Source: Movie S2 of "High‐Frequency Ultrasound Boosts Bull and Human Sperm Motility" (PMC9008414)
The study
The authors place sperm in a PDMS fluid chamber on a surface acoustic wave chip, where a pair of interdigitated transducers generates high-frequency ultrasound, and compare sperm movement before and after exposure. Most of the work uses thawed, cryopreserved bull semen diluted in a HEPES-based salt buffer; human sperm were also tested. This movie is probably bull sperm, but its caption does not say.

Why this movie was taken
It follows a single sperm across the treatment. It appears to be transmitted-light imaging without fluorescence, in a single panel, with printed labels including "Pre Exposure" and "Post Exposure". The coloured marks (a blue dot, a red line) are drawn on, presumably to track a sperm; they are not stains. The settings for this movie are not stated; the paper's main condition is 19.28 MHz, 2 W, 20 s, with the chip held at 23–25 °C. The movie is stated to play in real time; no clock is visible in the frames supplied. Scale bar 50 µm.

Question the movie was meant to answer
Does the behaviour of an individual sperm differ before and after ultrasound exposure, and if so, how?

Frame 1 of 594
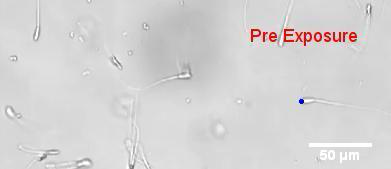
These are sperm, probably thawed bull sperm, lying in a shallow buffer chamber before any ultrasound reaches them. Each cell has a flattened head carrying the condensed nucleus, a midpiece wrapped in mitochondria, and a long flagellum. Normally, dynein motors along the axoneme burn ATP to slide microtubule doublets past one another, and the switching of that sliding from side to side sends bends down the tail and pushes the cell head-first. ATP comes from glycolysis and mitochondrial respiration, while pH, calcium and cAMP set how vigorously the motors work. Freezing and thawing is known to damage membranes and mitochondria, leaving many cells slow or immotile. The experiment asks whether acoustic pressure and streaming, perhaps with slight warming, can change the beating of one such cell.

The marked sperm is at its untreated baseline: its flagellum extends almost straight behind the head with only a shallow curve, which would fit a resting or weakly beating tail, though one frame cannot separate that from an instant within a beat. Nearby, another sperm's tail is clearly bent, and several tails lie close together in what may be a tangle or loose clump. Whether any of these cells is swimming, stuck or dead must await later frames.

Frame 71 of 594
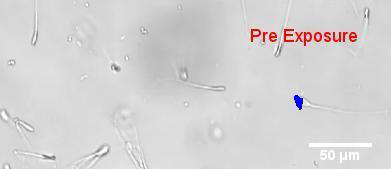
The marked sperm is alive but nearly immotile: its flagellum mostly holds one shallow curve, shifts slowly to another, and bends actively only in brief bouts, the clearest just before its head turns edge-on for a moment. Its tail moves from frame to frame only about a quarter as much as that of the swimming neighbour, so dynein sliding is possible but rarely expressed. The head swings enough to spread its track over a patch a few micrometres wide and about 10 µm tall; nearby particles drift by 2–4 µm, so even this small shift is partly passive. Low ATP, low cAMP, freeze–thaw damage or adhesion to the chamber surface could each hold the beat down.

The buffer itself supports swimming: the neighbour with the bent tail sends alternating bends along its flagellum and advances roughly 30 µm, leaving a nearly stationary cell behind. Some heads alternate between broad and narrow profiles, consistent with flattened heads rolling. Another sperm folds its tail into a hairpin and swings its head around, bending strongly without sustained forward progress. Motility therefore varies widely between cells before exposure.

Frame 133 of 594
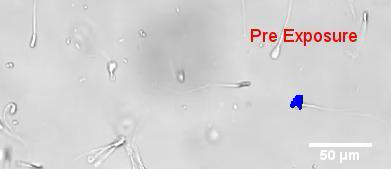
The marked sperm remains almost stationary, though its untreated flagellum is active a little more often. It holds a shallow curve for long stretches, then forms a clear kink behind the midpiece region and relaxes, so its axonemal dyneins can be switched on but the beat is not sustained. Late in the interval its head tips from its broad face to edge-on and stays there, a slow reorientation rather than continuous rolling. The track extends only about 3 µm headward, and particles nearby drift roughly 2 µm the same way, leaving little net swimming. Weak motor activation or a tethered cell could each explain this.

The neighbouring swimmer advances about 20 µm with alternating tail bends. The hairpin sperm repeatedly hooks and partly opens without progressing, perhaps from strongly asymmetric bending or freeze–thaw damage. The lower clump proves to contain sperm joined at their heads, with midpieces that splay and close; two end in small rings, perhaps coiled tails. This group advances about 17 µm, suggesting that at least one member is beating and dragging its partners. Another sperm's head tips from a compact profile to its broad face and stays there, showing reorientation rather than swimming.

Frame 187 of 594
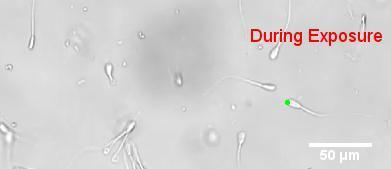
Ultrasound has only just been switched on, and the marked sperm remains a beating cell that barely advances. Its flagellum bends more strongly here, arching behind the head late in the interval and then dipping sharply from the midpiece. The arch appeared before exposure was labelled, so it probably reflects variation in the cell's own dynein-driven beat. The head gains about 4 µm, part of it shared drift.

Passive particles move only 1–2 µm across the switch, with no sudden sweep, so strong streaming is not evident yet. Any effect on the motors, through calcium, ATP supply or slight warming, would need longer to judge.

Untreated motility continued around it. The neighbouring swimmer advances about 20 µm toward the marked cell, near enough that later contact could confuse the comparison. Another sperm enters head-first and covers about 25 µm. The clump's joined end advances roughly 15 µm while its trailing filaments splay and close, supporting active propulsion by at least one member.

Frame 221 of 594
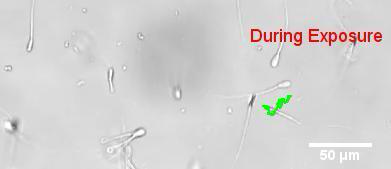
The marked sperm has begun to travel during exposure, and its flagellum has become far more active. The tail, which before mostly held one shape, now bends in most frames, moving about two to four times as much as before and as much as a swimming neighbour. Its head advances about 18 µm, compared with roughly 4 µm over the longer preceding interval, and turns edge-on repeatedly, which probably shows rolling. The stronger beat favours raised dynein activity over release from the surface alone; in mouse sperm, detaching from a surface changed beat frequency little (PMC4354980). Warming is a weaker explanation: in a later study of human sperm the boost came at the onset of ultrasound, before the chip warmed (PMC10866541).

Flow complicates the reading. A passive body in another focal plane, still before exposure, starts moving about seven frames after the sound begins and travels about 25 µm, and a blurred sperm shifts 10 µm, while in-focus particles move only 1–4 µm. This timing fits acoustic streaming that varies with depth. The marked cell's first diagonal run partly follows it, but its last stretch turns against that direction, favouring self-propulsion.

A sperm from below swims about 30 µm against this flow, rolling edge-on and reaching the neighbour's tail. The neighbour, already motile, gains 12 µm, so no uniform boost is evident.

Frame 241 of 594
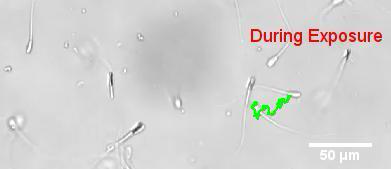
The marked sperm keeps travelling during exposure, steered by wide swings of its head. Over 20 frames its head gains about 8 µm net, close to the previous rate and far above its baseline. It first dips about 7 µm, then climbs about 10 µm as its flagellum goes from nearly straight to a strong bend in the distal half, then flattens and curves again. Its head shows its broad face, then narrows, consistent with continued rolling. The bends now reach far down the tail, which fits better-propagated dynein sliding, though release from a surface attachment could still contribute.

Flow persists out of focus: a blurred sperm drifts about 8 µm, and another moves about 10 µm tail-first, so it is probably being carried, while in-focus particles shift only 0–2 µm. The marked cell's climb opposes this drift, strengthening the case for self-propulsion. Both neighbouring swimmers also advance about 13–15 µm, rolling, and a nearby sperm with a nearly straight tail bends it only late.

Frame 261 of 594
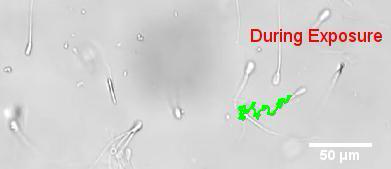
The marked sperm first keeps swimming, then makes little headway beside a neighbour. Its head gains about 10 µm within the first third of the interval, then swings across its path by up to roughly 10 µm while advancing only a few micrometres. Its motors have not stopped: a bend travels toward the tail tip, the flagellum returns to a shallow curve and then bends sharply behind the head, and the head alternates between broad and edge-on, consistent with rolling. The neighbour's flagellum lies across its path at this time, so steric hindrance or brief adhesion is possible, but uneven thrust would look the same and the drawn track hides any contact.

The neighbour still advances about 10 µm, and a sperm descending toward the pair covers about 14 µm, so motility is not broadly suppressed.

Depth-dependent flow has become clearer: a blurred round body moves roughly 45 µm while in-focus particles shift 0–3 µm, and two sperm drift tail-first about 11–13 µm. The marked cell's opening run partly follows this flow, so its displacement alone cannot measure ultrasound-enhanced propulsion. The clump's tails splay without advancing its joined end.

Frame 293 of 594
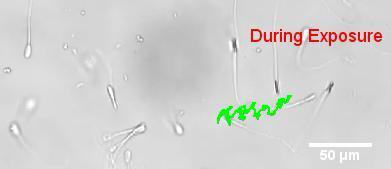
The marked sperm works past its neighbour and resumes travelling, advancing about 16 µm over 32 frames while its head sweeps back and forth through about 10–13 µm. Its flagellum curves sharply just behind the head, then carries bends farther down its length before straightening into a shallow curve. Dynein sliding is therefore still being switched and propagated. The head slips ahead while the neighbour's tail still lies across its path, and only afterward does the neighbour, swimming about 20 µm, draw that tail away. Contact may therefore have slowed the cell without holding it, and uneven thrust could explain the delay as well.

Flow remains a confounder: two sperm near the label drift about 17 µm roughly tail-first, partly in the marked cell's direction, though in-focus particles shift only 0–2 µm. The marked head's upswings against that drift come from its beat, but how much of its net gain is propulsion stays uncertain. Another out-of-focus sperm moves about 12 µm against the drift, its head flashing between profiles as it rolls. The clump still beats without advancing appreciably, so exposure has not made every active cell progressive.

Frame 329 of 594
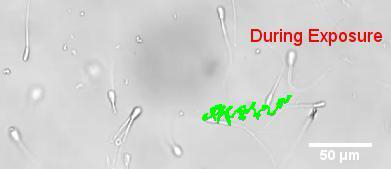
The marked sperm keeps beating vigorously under exposure but travels in bursts. Its head gains about 4 µm early, sweeps from side to side almost in place, then gains another 5 µm at the end, about 11 µm in all. Its flagellum bends strongly midway along its length, straightens during the pause and curves again as travel resumes, so dynein-driven bending has not shut down. The cause of the pause is unclear: the neighbour's tail has moved away, making continued hindrance by that cell less likely, while brief surface adhesion or an irregular beat remains possible.

Two sperm to its rear move roughly 22–26 µm obliquely tail-first, probably carried by flow. The marked cell shares some of this drift's direction but not its strong downward component, so flow alone poorly explains its path. The neighbour swims about 27 µm against that component, rolling as it goes. Another active sperm crosses a drifting head without visibly sticking. The clump advances about 12 µm as its filaments close, so its earlier stall was temporary.

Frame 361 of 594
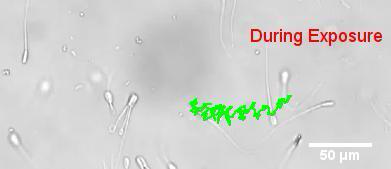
The marked sperm is still travelling in bursts under exposure, and this burst is more clearly its own work. Its head first climbs about 8–10 µm with almost no forward gain, then runs about 8–10 µm forward within roughly ten frames, and finally wobbles in place. A small in-focus particle just ahead stays put, and sperm to its rear drift about 14–25 µm tail-first, down the field, while the marked head ends higher. Flow therefore poorly explains the path; dynein-driven swinging does so better. Its flagellum remains curved during the last pause, so the beat probably persists but yields uneven thrust, perhaps through asymmetry or brief surface contact.

The rolling neighbour swims out of view against the drift. Another sperm kinks its tail sharply, then straightens it while moving head-first about 15 µm, partly with the flow. The clump advances about 10 µm, its joined end alternating between broad and narrow profiles, so it probably rolls as its filaments close and splay.

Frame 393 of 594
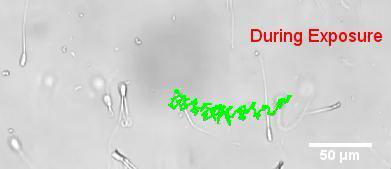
The marked sperm makes some of its steadiest headway so far, advancing roughly 14 µm in uneven bursts. It gains about 6 µm early, works its head up and down with little gain, lunges about another 6 µm, then swings upward. Its flagellum goes from almost straight to sharply curved behind the head, so dynein bending still steers each swing. The cell passes a small in-focus particle that stays put and ends about 10 µm higher, while a passive-looking sperm to its rear slides about 24 µm down and tail-first. Flow may add forward drift but cannot explain the climb.

The joined group ahead resolves into heads stuck side by side with three filaments behind them, so it may hold three cells. Two filaments end in small rings near the end of the midpiece and only one continues as a long tail. The group pivots and advances about 12 µm against the downward drift, its fan opening and closing as it probably rolls. Another sperm swings and bends vigorously yet gains only about 5 µm, so beating during exposure still need not produce progress.

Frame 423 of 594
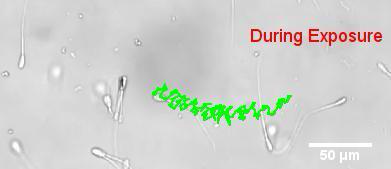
The marked sperm keeps making headway during exposure, about 12–14 µm in two bursts with a pause between them. Its flagellum sweeps from a sharp curve to a nearly straight line, then forms a long arc reaching toward the tip before curving again, so dynein-driven bends probably still travel down the whole tail. The pause therefore looks like uneven thrust rather than motor shutdown. A refractile body behind it sinks about 15 µm while in-focus particles hardly move; the cell does not follow this downward drift, which favours self-propulsion.

Other active cells show that beating and progress remain separable. The joined group ahead opens and closes its midpieces but gains only about 5 µm, as expected if one long tail must push several bodies, two of which end in looped, probably coiled tails. A second group, an apparent pair joined at the heads, advances about 15 µm. The vigorously bending sperm behind the marked cell still swings its head with only about 5 µm gained. Exposure has not given every motile cell steady progression.

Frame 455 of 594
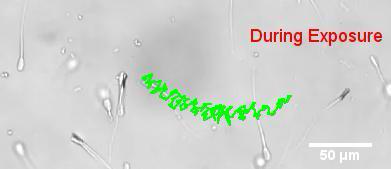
The marked sperm keeps swimming under exposure, gaining roughly 10 µm forward and ending about 11 µm higher, with less obvious pausing than before. Its flagellum straightens to a shallow curve, then bows into a long arc from behind the head, so dynein-driven bending persists. Part of the climb may be beat swing, but a refractile body behind it sinks about 25 µm while in-focus particles stay put, so flow does not explain its path.

The joined group ahead fans its three filaments as the heads turn broad and closes them as the heads turn edge-on, suggesting that the assembly rolls, yet it gains only about 2 µm. The small loops that end two of the filaments may be tails folded at the distal midpiece or retained droplets; neither would make thrust like the one long tail. The other joined pair advances about 19 µm against the sinking drift, while the vigorous bender behind gains about 6 µm. Tail structure and attachment probably still limit what beating achieves.

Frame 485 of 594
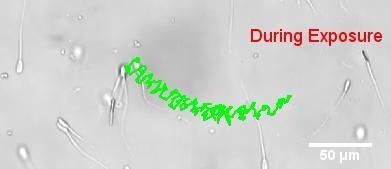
The marked sperm swims into the joined group ahead, works beside its heads, then swings away. It first hovers while its head moves up and down, then lunges to about 14 µm beyond its starting point, seemingly touching or nearly touching the group, before ending about 15 µm higher but only about 5 µm ahead. The track hides any contact, so steric deflection is likely but unproven. Its tail still forms a broad curve, so the motors probably keep running. An out-of-focus body drifts about 40 µm down and forward, so flow may have aided the approach but cannot explain the upward swing.

The group's fan opens while its heads move only about 5 µm upward. One filament's end changes from a narrow club to a ring, favouring a flat, coiled tail tip over a round droplet. Such a tail would push poorly. The other pair advances about 15 µm, and a downward-facing sperm kinks its tail and travels head-first, so beating and progress still differ between cells.

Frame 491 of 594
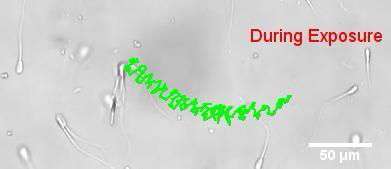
The marked sperm keeps beating but makes almost no headway, its head hovering beside the joined heads. Its head shows its broad face, then turns dark and edge-on, while the flagellum opens from a tight arc toward a long shallow curve. Dynein-driven bending and rolling therefore probably continue, and the lack of progress is better explained by the bodies in its way, or by too short an interval, than by motor failure. Whether the heads touch stays hidden under the drawn track. A refractile body drifts about 6 µm down and partly forward, so flow still acts here.

The joined group shifts only about 2 µm although its one long tail still swings, as expected if that single beat must drag its partners and their shortened tails. The other pair's midpieces spread and close twice over these six frames while it advances about 4 µm, suggesting repeated beating or rolling rather than drift. Behind, one sperm bends its tail and turns its head about 8 µm away, and the downward-facing sperm forms a strong bend with little progress, so thrust still varies between cells.

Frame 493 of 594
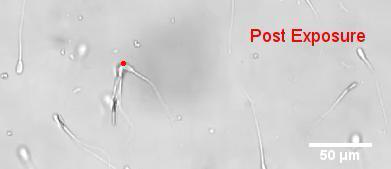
Ultrasound has just ended, and the marked sperm is still beating. With the earlier track cleared, its flagellum forms an S, hooked near the midpiece and curved the opposite way toward the tip; a frame later it opens into a shallower curve. Opposing bends fit dynein sliding switched along the axoneme, so the motors did not stop when the sound did. Its head lies against or almost against the side of the joined heads and moves about 3 µm toward them, so overlap or adhesion is possible.

The group's long tail also swings, and the other pair's midpieces open and close. The downward-facing sperm, bent at first, straightens its tail and swims head-first out of view, while another turns from edge-on to broad. In-focus particles stay put and one blurred body shifts about 2 µm upward, against the earlier sinking, perhaps as streaming relaxes. Two frames cannot show whether improved swimming persists.

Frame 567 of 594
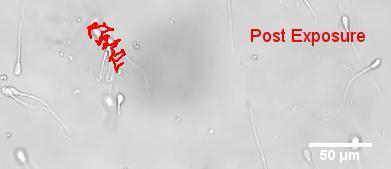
The marked sperm keeps swimming after the ultrasound stops, and its progress no longer needs flow to explain it. Its head moves about 38 µm net over 74 frames, zigzagging through sideways swings of up to roughly 10 µm, a rate similar to exposure and far above its untreated wobble. In-focus particles and most blurred bodies now shift 2 µm or less, as expected once acoustic streaming stops. One blurred body moves the same way, but it flashes between profiles and may be a turning sperm. The beat therefore still makes useful thrust, though a lasting dynein response and release from the surface both remain possible.

The marked head first swings clear of the joined heads, then returns, crosses in front of them and pulls ahead. The joined group shifts about 20 µm in the same direction, mostly early. Much of that early shift is the group pivoting away from the marked head, so a push or its own long tail could move it as well as a pull. Later its looped tail tips creep only about 6 µm while the marked head gains further. The track hides any join.

The other joined pair covers about 44 µm at close to its exposure rate, whereas a sperm below the group turns its head in place, so persistence is not uniform.

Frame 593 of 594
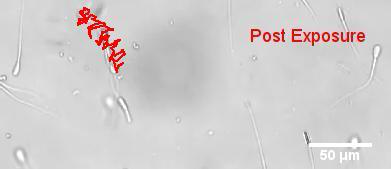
The marked sperm still travels as the post-exposure record ends, gaining about 13–15 µm in 26 frames, close to its earlier post-exposure rate. It swings sideways, hovers over a few micrometres with little gain, then surges again, so thrust is still uneven. In-focus particles and a blurred body behind it stay nearly still, making flow an unlikely cause. Continuing dynein-driven beating fits best.

The joined group keeps following. Its looped tails close together, swing to one side and advance about 7 µm, roughly half the marked head's gain, so the group lags without being clearly left behind. It may be rolling and lining up behind the marked cell, held to or dragged along by its flagellum, or moving on its own long tail; the track still hides any join.

Other cells remain motile: the second pair opens and closes its midpieces as its heads leave view, and three sperm advance about 7–15 µm, two clearly flashing edge-on. The cell below the group mainly pivots. This sperm clearly changed from an occasional weak bend to sustained travel, but one cell without an unexposed control cannot separate motor stimulation from surface release.

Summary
A sperm swims when axonemal dyneins slide microtubule doublets, powered by ATP, and send bends down its flagellum. Before exposure (frames 1–186), the marked sperm was alive but nearly immotile. Its tail mostly held one curve, bent in brief bouts, and moved from frame to frame only about a quarter to under a half as much as a swimming neighbour's. It gained about 10 µm, some of it shared drift. Ultrasound was on from frame 187. Within the next 34 frames its tail movement rose to the neighbour's level and the cell began to travel, turning edge-on repeatedly as if rolling. It slowed beside a neighbour's tail (about frames 250–266), worked past it, and advanced in bursts to frame 485, covering roughly 130 µm net. Passive out-of-focus bodies, almost still before, began to drift about seven frames after the sound came on, which fits acoustic streaming, but the sperm's climb opposed much of that drift. It reached a joined group of sperm at frames 475–493. After the sound stopped, those bodies stood still, yet the sperm kept beating and moved another 50 µm or so by frame 593. The unmarked final frame shows its head about 24 µm ahead of the joined heads, which lie along its flagellum.

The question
The movie answers partly. This sperm's behaviour clearly differed: net progress rose from about 0.05 µm per frame before exposure to about 0.4 during it and about 0.5 afterwards. Occasional weak bends gave way to sustained zigzag travel with wide head swings. This fits the authors' caption, which calls it an immotile sperm turned motile, with the qualification that it was already twitching. The gain outlasted the sound and the streaming, so flow alone cannot explain it. The increase in tail bending favours raised dynein activity over surface release alone. Warming is a weaker candidate: in later work on human sperm the boost came at the onset of ultrasound, before the chip warmed (PMC10866541). Release and spontaneous recovery remain possible, since tail movement was rising slightly in the last frames before the switch. The movie has one marked cell, no unexposed control and a short follow-up, and contact with the joined group complicates the post-exposure run.

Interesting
First, more frequent bending, travel and repeated edge-on turns appeared together soon after the switch (frames 187–221). The head had also tipped edge-on before exposure, but then stayed there for many frames. In mouse sperm, a tethered cell that detached began periodic rolling with little change in beat frequency (PMC4354980), so the stronger beat here suggests more than detachment. I am confident of the stronger bending and fairly confident of the rolling. Non-adhesive chambers, sham exposure and high-speed measurement of beat frequency and bend amplitude would separate the causes.

Second, neighbours that were already swimming showed no obvious boost, and some vigorous benders still made little progress. Ultrasound might mainly help weak beaters with intact axonemes; in human sperm the least motile cells gained most (PMC10866541). The companion movie warns against reading displacement alone: its sperm, already swimming, gained little during exposure, perhaps snagged near debris, and swam off only some frames after it ended. This is tentative, because few cells were followed. Tracking many cells ranked by baseline speed, with viability and mitochondrial-potential dyes, would test it.

Third, some sperm swam as joined groups, and one group had two looped tail ends and only one long tail, visible from before exposure (frame 92) to the end. Heads may adhere after freeze–thaw damage, and osmotic stress could coil tails; because the loops were there beforehand, ultrasound did not cause them. I am confident of the joining and moderately confident of the coiling. Comparing fresh with thawed semen across a range of osmolarities, with membrane dyes, would test both.

